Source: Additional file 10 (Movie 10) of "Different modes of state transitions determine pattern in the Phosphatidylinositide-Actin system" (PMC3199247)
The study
The authors treat Dictyostelium discoideum cells with latrunculin A, an inhibitor of actin polymerization, and film how filamentous actin and PTEN are arranged at the cell surface. PTEN is a phosphatase that degrades the membrane lipid PIP3; it shuttles between the cytoplasm and the plasma membrane.

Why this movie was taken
To look at PTEN while actin wave formation is disturbed. The cell is kept in 2 µM latrunculin A. It expresses GFP-PTEN (in cells lacking their own PTEN) and mRFP-LimEΔ, a label for filamentous actin. TIRF microscopy shows mainly the surface attached to the substrate. Left panel: merge, PTEN green and actin red. Middle: GFP-PTEN alone. Right: mRFP-LimEΔ alone. The printed clock, in seconds, runs from 0 to 4000; the stated frame interval is 2 s, but the file holds only about 401 distinct pictures. The length of the scale bar is not stated for the movie. Part of a second cell shows at the lower edge.

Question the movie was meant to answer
How are PTEN and actin distributed on the attached cell surface over time under this treatment, and does either distribution change?

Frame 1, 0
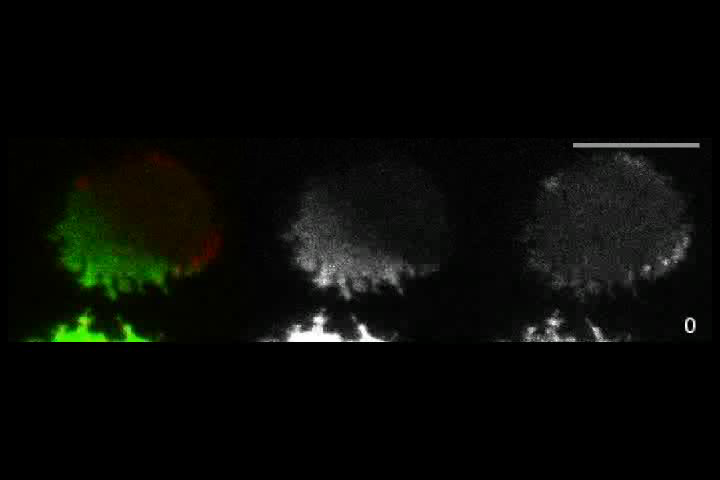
The attached membrane of this Dictyostelium cell is already split into two domains, one rich in PTEN and one nearly free of it. PTEN moves between cytoplasm and membrane, and where it binds it converts PIP3 to PI(4,5)P2. In untreated cells, PI3-kinase and PTEN hold opposing territories: PIP3-rich, PTEN-poor membrane usually goes with actin assembly and protrusion, PTEN-rich membrane with the rear and flanks. On the substrate-attached surface, travelling actin waves commonly separate the two. Latrunculin A sequesters actin monomers, and 2 µM probably weakens polymerization without abolishing it, so the experiment asks whether PTEN can still form and shift its patterns when actin waves are disturbed.

Here GFP-PTEN occupies the side toward the neighbouring cell and one flank, fading into the depleted remainder. LimEΔ reports no wave or continuous actin band at the boundary, only a weak, even signal and small clusters along the margin, strongest beside the PTEN-poor area. The cell is rounded, but its PTEN-rich edge carries short, finger-like projections, perhaps retraction fibres left as the margin withdrew. The PTEN-poor area is probably PIP3-rich, though PIP3 is unlabelled. One frame cannot show whether this polarity is stable or moving.

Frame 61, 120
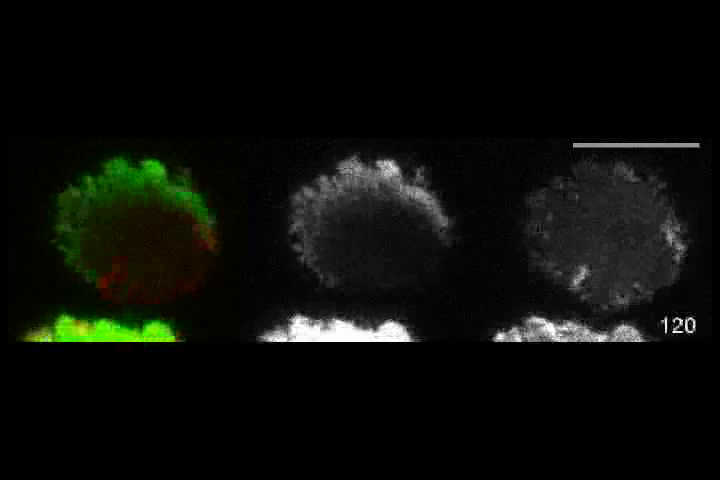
The PTEN pattern is travelling: the PTEN-rich domain has moved around the cell perimeter by nearly two fifths of a turn, a little over 1° per second. GFP-PTEN advances along the flank to the side away from the neighbour and then down the opposite flank. At its trailing end, the membrane facing the neighbour steadily loses PTEN, with a last patch surviving there until about 96 s before fading. By 120 s PTEN forms a narrower marginal crescent, and the depleted area fills most of the attached surface. The cell stays in place but its margin responds: the side away from the neighbour draws in by nearly a tenth of the cell radius as PTEN arrives, while the side losing PTEN moves outward.

PTEN is known to exchange rapidly with the cytoplasm, so the domain probably moves by binding at one end and release at the other. PIP3 is known to weaken PTEN's membrane binding (PMC6203803), so PIP3 accumulation may drive the release. LimEΔ shows no continuous actin band, but two small clusters travel with the domain, one just ahead of its leading end and one just behind its trailing end. Residual actin is therefore coupled to the moving ends, although the movie cannot show whether it drives them; in cells given more latrunculin such waves still travel (PMC6203803).

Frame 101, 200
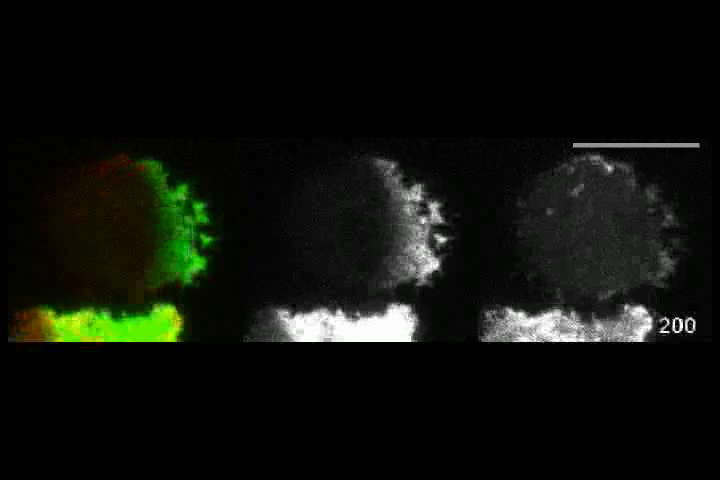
The PTEN domain keeps circling in the same direction, advancing about another quarter turn, so the cell sustains a rotating pattern. GFP-PTEN extends down the flank toward the neighbour by about 160-176 s, while the opposite flank and then the side away from the neighbour lose it. Release outpaces new binding, so the crescent shortens; by 200 s it has broadened inward again, perhaps because PTEN freed from the trailing membrane rebinds there.

The LimEΔ clusters keep their places relative to the domain. The leading one runs down the flank ahead of PTEN and fades by about 168 s, while the trailing one follows the retreating end up the vacated flank and onto the side away from the neighbour by 200 s. Residual polymerization is therefore probably favoured just outside the PTEN domain, where PIP3 may be rising or not yet degraded, but it is confined to short stretches of margin and forms no wave across the attached surface. The PTEN-rich margin becomes deeply notched, consistent with local retraction, while the opposite margin stays smooth. The neighbour also develops a PTEN-depleted end, so domain formation is not unique to this cell.

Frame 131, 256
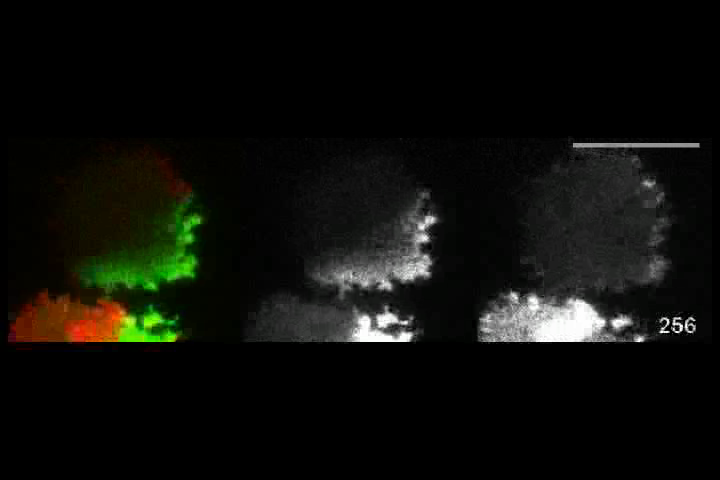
The PTEN domain has come almost full circle: it re-enters the neighbour-facing membrane that had lost it by 120 s, so this membrane can cycle between PTEN-poor and PTEN-rich states. GFP-PTEN spreads along that side mainly between 208 and 240 s, faintest at its advancing tip, as would fit progressive binding. The membrane facing away from the neighbour releases PTEN meanwhile, and small LimEΔ clusters follow the trailing end down the flank, still without forming a band.

The neighbour-facing margin turns from smooth to jagged as PTEN arrives, which strengthens the link between PTEN and local retraction.

In the neighbour, the PTEN-depleted region expands across most of the visible surface. LimEΔ is strong there, most of all beside the boundary by 248-256 s, while the shrinking PTEN-rich end pulls back, leaving curled strands that are probably retraction fibres. This cell apparently retains more actin, though higher probe expression or closer attachment could also brighten LimEΔ.

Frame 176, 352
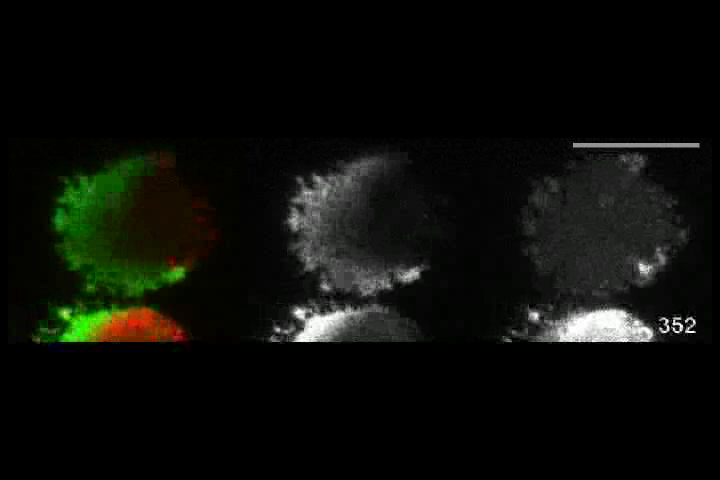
The PTEN domain completes its first full circuit and passes its starting point: its centre is back over the neighbour-facing side and first flank by about 320, its slower trailing end by 352, giving a period of roughly 320-350 s. GFP-PTEN creeps across the neighbour-facing membrane until about 304, then climbs the flank quickly and reaches the far side. The trailing end retreats more slowly, so binding now outpaces release and the crescent lengthens. A small LimEΔ cluster runs up this flank just ahead of PTEN between about 272 and 312; the margin behind it then becomes fringed. Meanwhile the vacated flank bulges slightly outward, and LimEΔ brightens beside the trailing end at 352, consistent with weak residual polymerization there.

The neighbour reverses polarity. Its PTEN-rich end loses PTEN by about 304 and then extends, while PTEN builds up at the opposite end, which pulls back by 336, leaving PTEN-bearing strands. Strong LimEΔ borders the new domain, so actin and PTEN probably remain more tightly coupled here. Whether PTEN travelled through the hidden part of this cell or bound anew is unclear.

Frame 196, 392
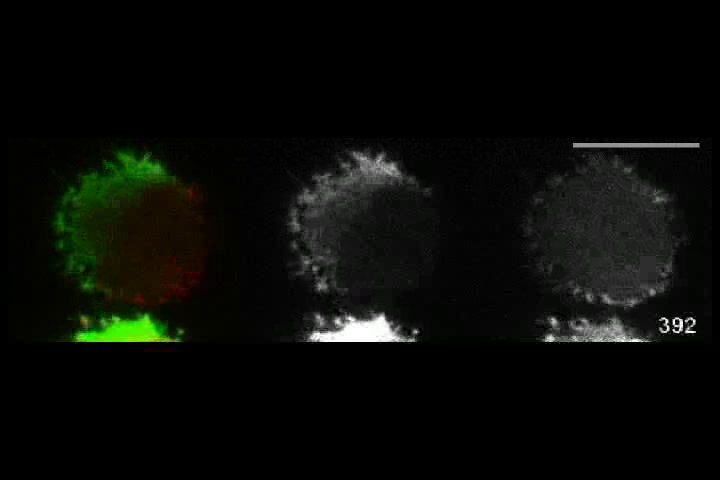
The main cell enters a second cycle: its neighbour-facing membrane again releases PTEN, roughly 320 s after first losing it, in line with the first circuit. The trailing end, slow before, now clears most of this side by 384, while PTEN strengthens on the side away from the neighbour. Release again outpaces net binding, and the crescent narrows.

LimEΔ marks the vacated membrane: the cluster beside the trailing end spreads along the margin by 368-376, then continues as weaker spots that reach the neighbour-facing side by 392, keeping pace with the retreating PTEN. That margin becomes smoother as PTEN leaves. Actin assembly here probably follows PTEN loss, perhaps through rising PIP3, but remains confined to a short, moving stretch of margin.

In the neighbour, PTEN sweeps across the visible membrane, mostly by 376, and replaces the strong LimEΔ zone. Its margin then turns jagged and draws in, consistent with retraction. This directional spread favours a travelling domain here too, although actin and PTEN change together.

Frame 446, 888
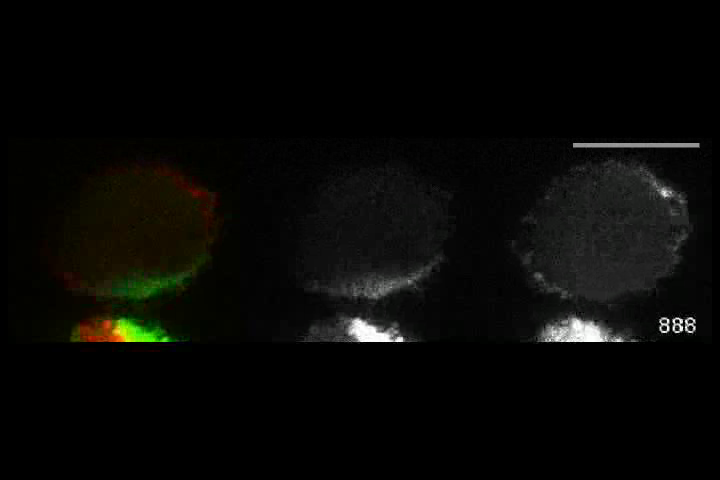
The main cell keeps its rotating pattern in the same direction: PTEN circles from the side away from the neighbour, past the flank and neighbour-facing side, back to the opposite flank by 720. Matching positions at 392 and 720, and at 472 and 808, give a period of about 330 s, so the oscillator is fairly regular despite latrunculin. The domain then shrinks: from about 40% of the attached surface near 670 to about 4% at 864, when only a thin rim runs down the flank. This rim links the old crescent to a thin, weak one on the neighbour-facing side by 888, so the passage still looks like travel. Release probably outpaced binding, rather than bleaching dimming it, since GFP-PTEN was much brighter at 808.

LimEΔ clusters keep travelling just ahead of and behind PTEN, and at 856-888 LimEΔ lines most of the vacated flank, without a wave across the attached surface.

The weak crescent's margin is almost smooth, and the PTEN-filled neighbour is smooth at 560, so PTEN does not always coincide with a jagged, retracting edge as earlier notes implied; retraction may need time or more PTEN.

The neighbour loses most PTEN by 808, with strong LimEΔ replacing it, then regains PTEN at the opposite end by 888.

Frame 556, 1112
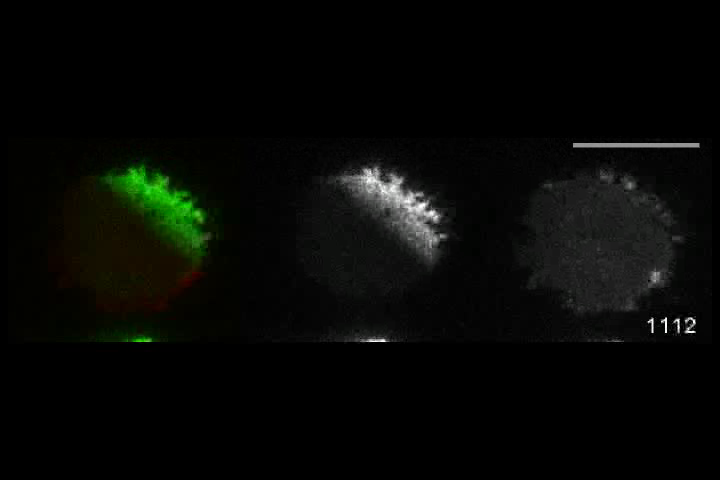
The main cell continues its cycle, but PTEN nearly leaves the attached membrane midway, for the second time. GFP-PTEN thickens on the neighbour-facing side by 928 and spreads over the adjoining flank by 960. Between 1000 and 1040 release far outpaces binding, leaving only marginal patches; LimEΔ still outlines the cell, so detachment is unlikely. A faint PTEN trace appears on the far side by about 1040-1048, while old patches remain on the first flank. By 1072 it is a crescent over the far side and opposite flank, strengthening by 1112 and lengthening at both ends, so a single direction of travel is no longer clear. PTEN could bind there anew, perhaps where accumulated PIP3 breakdown products favour it, or reach this edge from the free upper membrane, which TIRF does not show; in companion three-dimensional recordings of this study, PTEN on attached and free membrane is continuous.

LimEΔ marks that site at 1040 and fades as PTEN arrives; one cluster then slides along the flank just ahead of PTEN. Residual actin therefore borders the domain on PTEN-poor membrane rather than only following PTEN loss, as suggested earlier.

The smooth neighbour-facing margin becomes jagged by 928 as PTEN strengthens, supporting a dose or delay effect. The neighbour fills with PTEN by 960, then mostly withdraws from view by 1072, consistent with retraction.

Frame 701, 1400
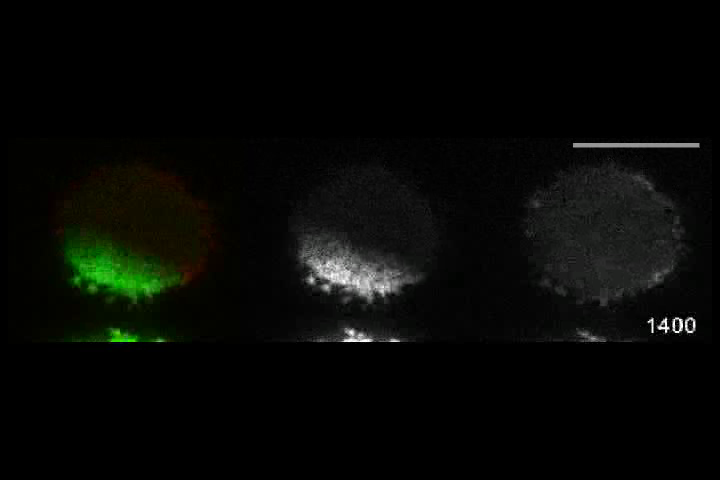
The main cell's pattern shifts from steady rotation toward alternation between opposite sides. GFP-PTEN first spreads at both ends of its crescent, down one flank by 1208 and onto the other by 1256, leaving only a neighbour-facing depleted pocket. Release then takes over quickly: a thin, patchy rim remains on the far side at 1304-1336 and almost nothing at 1352. LimEΔ still outlines the attached surface, so the cell has not lifted off. By 1400 a strong crescent occupies the neighbour-facing side and adjoining flank, centred on the former pocket. With nearly no PTEN on the attached flanks, the domain did not creep along the visible margin. It either formed anew, probably as PIP3 fell there first, or spread down from the free upper membrane, which is out of view. This near-emptying comes about 300 s after the last.

A LimEΔ cluster keeps just ahead of PTEN on the first flank up to about 1200; as PTEN retreats after 1272, LimEΔ follows its end back up that flank, then lines much of the bare margin at 1352. The edge, notched while PTEN-rich, is smoother and further out by then.

The neighbour alternates too: LimEΔ-rich membrane extends into view from 1208 to 1304, then PTEN replaces it by 1352.

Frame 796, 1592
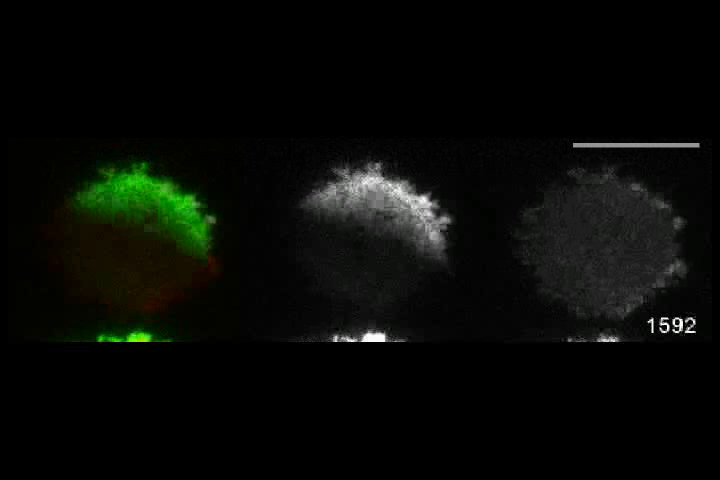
The main cell keeps alternating: PTEN empties from one side and reappears on the opposite one. GFP-PTEN first spreads from the neighbour-facing crescent up both flanks, until by 1464 only a pocket toward the far side is depleted. Release then dominates, leaving patches on the neighbour-facing rim at 1528. At 1552-1560 only a small, weak patch has begun on the far side; by 1592 it is a strong crescent there and on the adjoining flank. The attached flanks are nearly empty in between, which argues against travel along the visible margin, although PTEN could still have crossed the unseen free membrane.

As in the previous swing, the new domain starts in the last PTEN-free pocket, perhaps because PIP3 peaked and declined there first while newly vacated membrane is still refractory. This emptying comes only about 200 s after the last, so the earlier 300 s spacing was not a fixed interval.

LimEΔ clusters on the far side at 1528, beside the new patch at 1560, and fades as PTEN covers it. That margin is jagged within about 30 s, so any retraction delay is short.

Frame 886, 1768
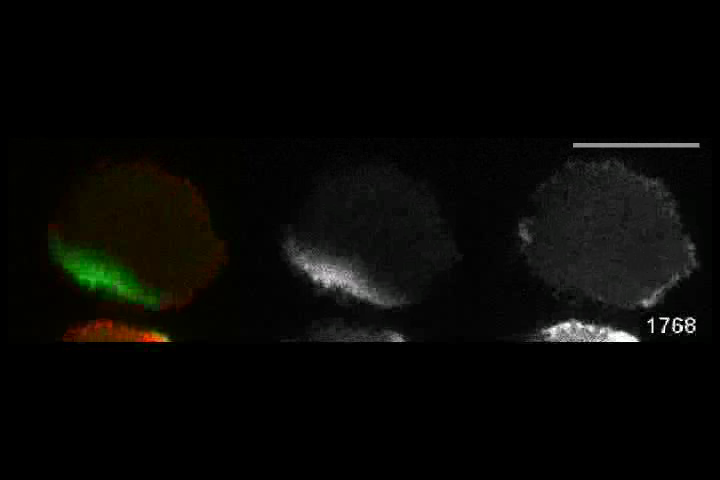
The main cell completes another swing, emptying PTEN from the far side and the adjoining flank before building a domain opposite. GFP-PTEN first spreads inward and along both flanks by 1616-1632. Release then starts at the inner boundary and works outward, leaving only patches on the notched rim at 1712 and almost none at 1744, perhaps because a PIP3-rich region expands outward. Within about 24 s, a faint trace on the neighbour-facing margin becomes a strong crescent, too fast and too isolated to be ordinary creeping along the visible margin.

This domain again arises within the area left PTEN-free when the last domain was widest, here about a third of the perimeter as in the previous swing, as a refractory period elsewhere would predict. Emptyings again come slightly under 200 s apart, and the neighbour-facing crescent recurs after roughly 370 s, so alternation runs only a little slower than rotation did.

LimEΔ lines the whole vacated margin at 1728-1744, then brackets the new crescent at both ends. The notched margin smooths and moves outward as PTEN leaves. In the neighbour, LimEΔ-rich membrane extends into view as PTEN recedes.

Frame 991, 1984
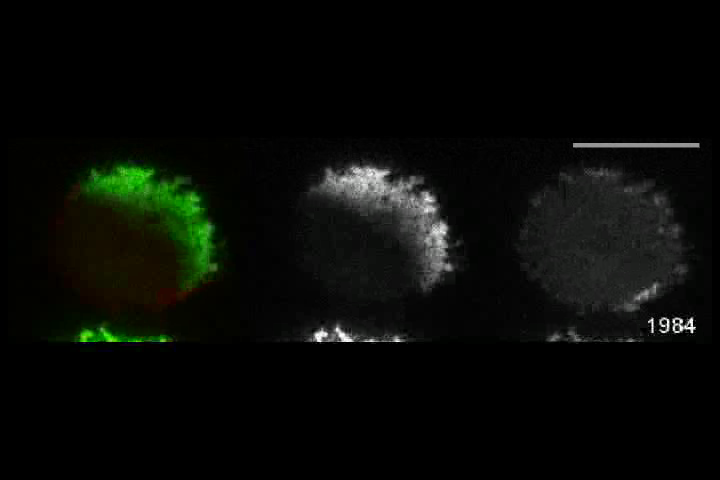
The main cell makes another swing to the opposite side, and the alternation now looks regular. GFP-PTEN first thickens inward and climbs the flank by 1808-1840. Release then works outward from the inner boundary, leaving patches on the notched neighbour-facing rim at 1912. A faint patch is already present on the far side then, with empty flanks between, so new binding begins before the old domain is gone. It becomes a crescent by 1944 and spreads both ways along the margin by 1984. Far-side crescents of equal size recur after about 370 s, as the neighbour-facing ones did, so the alternating cycle is steady and only slightly longer than the rotating one.

LimEΔ clusters at the new site at 1912 and fades as PTEN binds. The PTEN-free flank bulges by 1840 beside LimEΔ clusters, consistent with weak protrusion, then flattens and becomes jagged once PTEN covers it by 1984; there a LimEΔ cluster slides along the margin just ahead of PTEN.

In the neighbour, PTEN enters from one end from 1840, replacing LimEΔ-rich membrane; by 1912 the margin has pulled back, leaving PTEN-bearing strands.

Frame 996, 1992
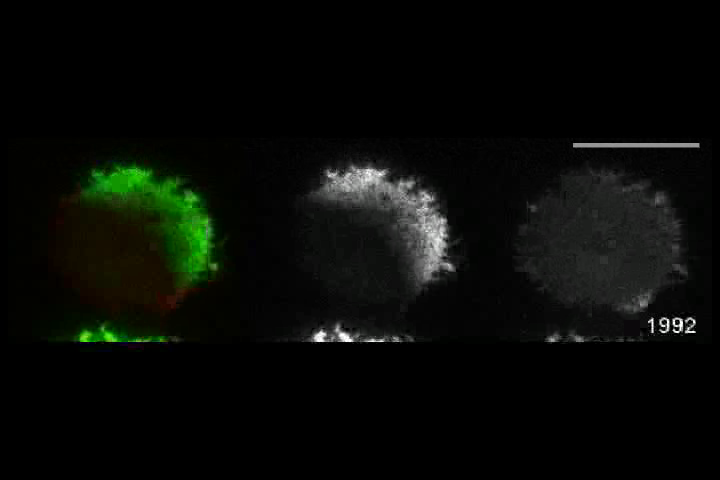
The main cell's PTEN domain barely advances in these 8 s, but its leading end on the flank shows how closely actin loss and edge retraction go together. GFP-PTEN still covers the far side and this flank, and on the flank it reaches slightly further inward, consistent with continued net binding. Just ahead of it, the LimEΔ arc bordering the neighbour-facing side shortens to a small cluster on a blunt lobe. Between that lobe and the PTEN domain the margin draws in, leaving a notch and a short PTEN-bearing strand, probably a retraction fibre.

PTEN probably lowers PIP3 here and so removes support for the residual actin, letting the edge give way. However, actin loss and retraction appear together within one 8 s step, so their order is unresolved. The remaining cluster keeps its place just outside the PTEN end, and LimEΔ is weak elsewhere. The neighbour's visible edge stays PTEN-rich and retracted, with no clear change.

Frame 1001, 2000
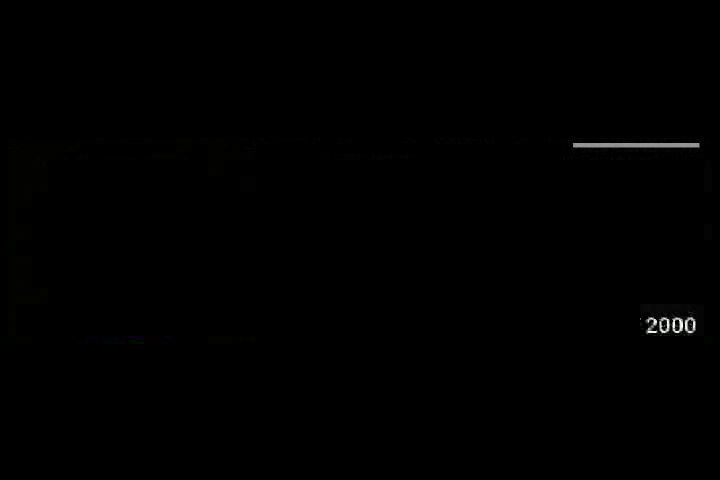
This frame says nothing about the cells' state: GFP-PTEN and mRFP-LimEΔ disappear from both cells at once, within 8 s, leaving only the clock and scale bar, so this is almost certainly a blank picture or a break in the recording. PTEN release would look different. In earlier emptyings GFP-PTEN left over tens of seconds, from the inner boundary outward, while LimEΔ still outlined the attached surface. Detachment from the substrate would also be unlikely to remove both cells, and every trace of their fluorescence, together.

The last readable state is therefore that at 1992, with PTEN on the far side and adjoining flank, and residual actin clustered just ahead of it. If alternation continued at its recent pace, this domain would probably empty near 2100 and a new one form on the neighbour-facing side. Only returning images can test that, and the length of any gap will limit how confidently the cycles can be linked.

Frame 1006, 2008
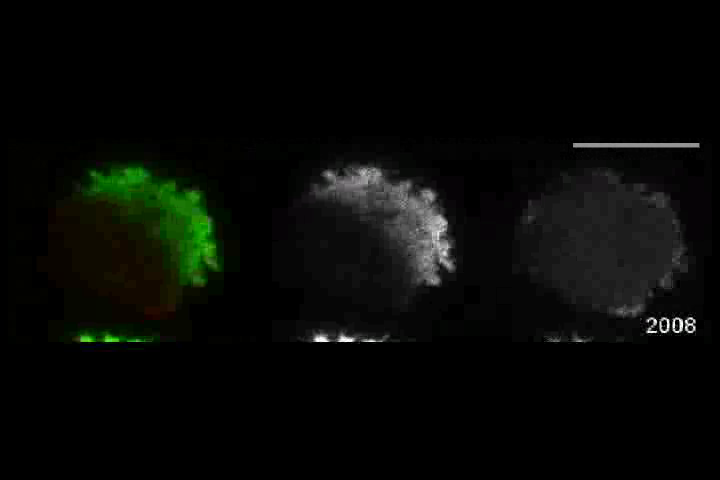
The main cell carries on through the gap: its PTEN domain still covers the far side and the adjoining flank, as at 1992, so the loss at 2000 was a blank picture and not PTEN release or detachment. The readable frames are only 16 s apart, short against a cycle of about 350 s, so this domain can safely be treated as the same one.

GFP-PTEN is strongest along the notched, strand-bearing margin and fades inward, with no sign yet of the clearing from the inner boundary that began earlier emptyings. PTEN binding therefore probably still matches or exceeds release. LimEΔ remains clustered on the neighbour-facing side just beyond the PTEN end, with weaker spots on the PTEN-free opposite flank and a few along the PTEN-rich margin. Residual actin thus favours PTEN-poor membrane without being strictly excluded elsewhere, and forms no wave.

The neighbour's visible edge stays PTEN-rich and jagged, still apparently retracted.

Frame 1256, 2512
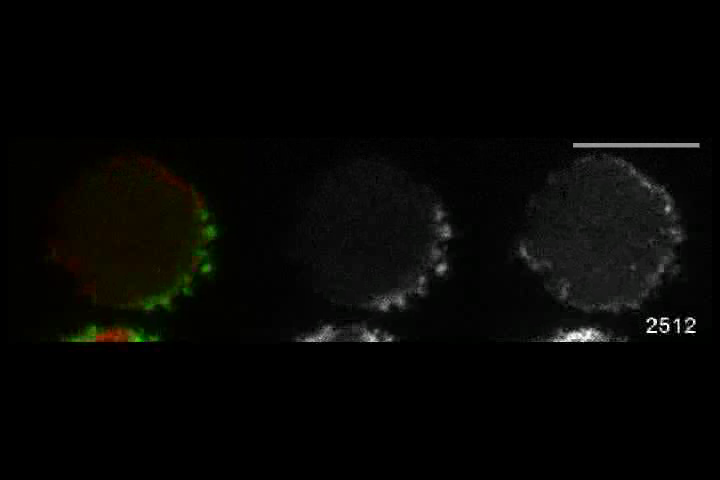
The main cell keeps alternating through two and a half more swings, and the predicted emptying near 2100 occurs. By 2096 only a faint trace of GFP-PTEN remains on the flank it had filled; by 2176 a strong crescent covers the opposite flank and the neighbour-facing side. It shrinks to marginal patches by 2256 and is gone by 2288, and PTEN is back on the far side and first flank by 2344. That domain is widest at about 2424, roughly 410 s after its counterpart near 2016, so the cycle is beginning to lengthen. Fresh binding and fast travel, including travel over the free membrane, cannot be separated here.

By 2424 PTEN has spread inward and along both ends to cover about 70% of the attached surface, leaving one pocket on the opposite flank. By 2512 it survives only on the beaded, notched rim, as if release again worked outward from inside. LimEΔ clusters in that former pocket, where the next domain will probably form, and lines vacated margin, most completely when PTEN is lowest.

The returning-PTEN flank bulges at 2256, then flattens and becomes jagged.

In the neighbour, LimEΔ-rich membrane extends at 2256, PTEN replaces it by 2344, and by 2512 LimEΔ returns centrally, flanked by PTEN.

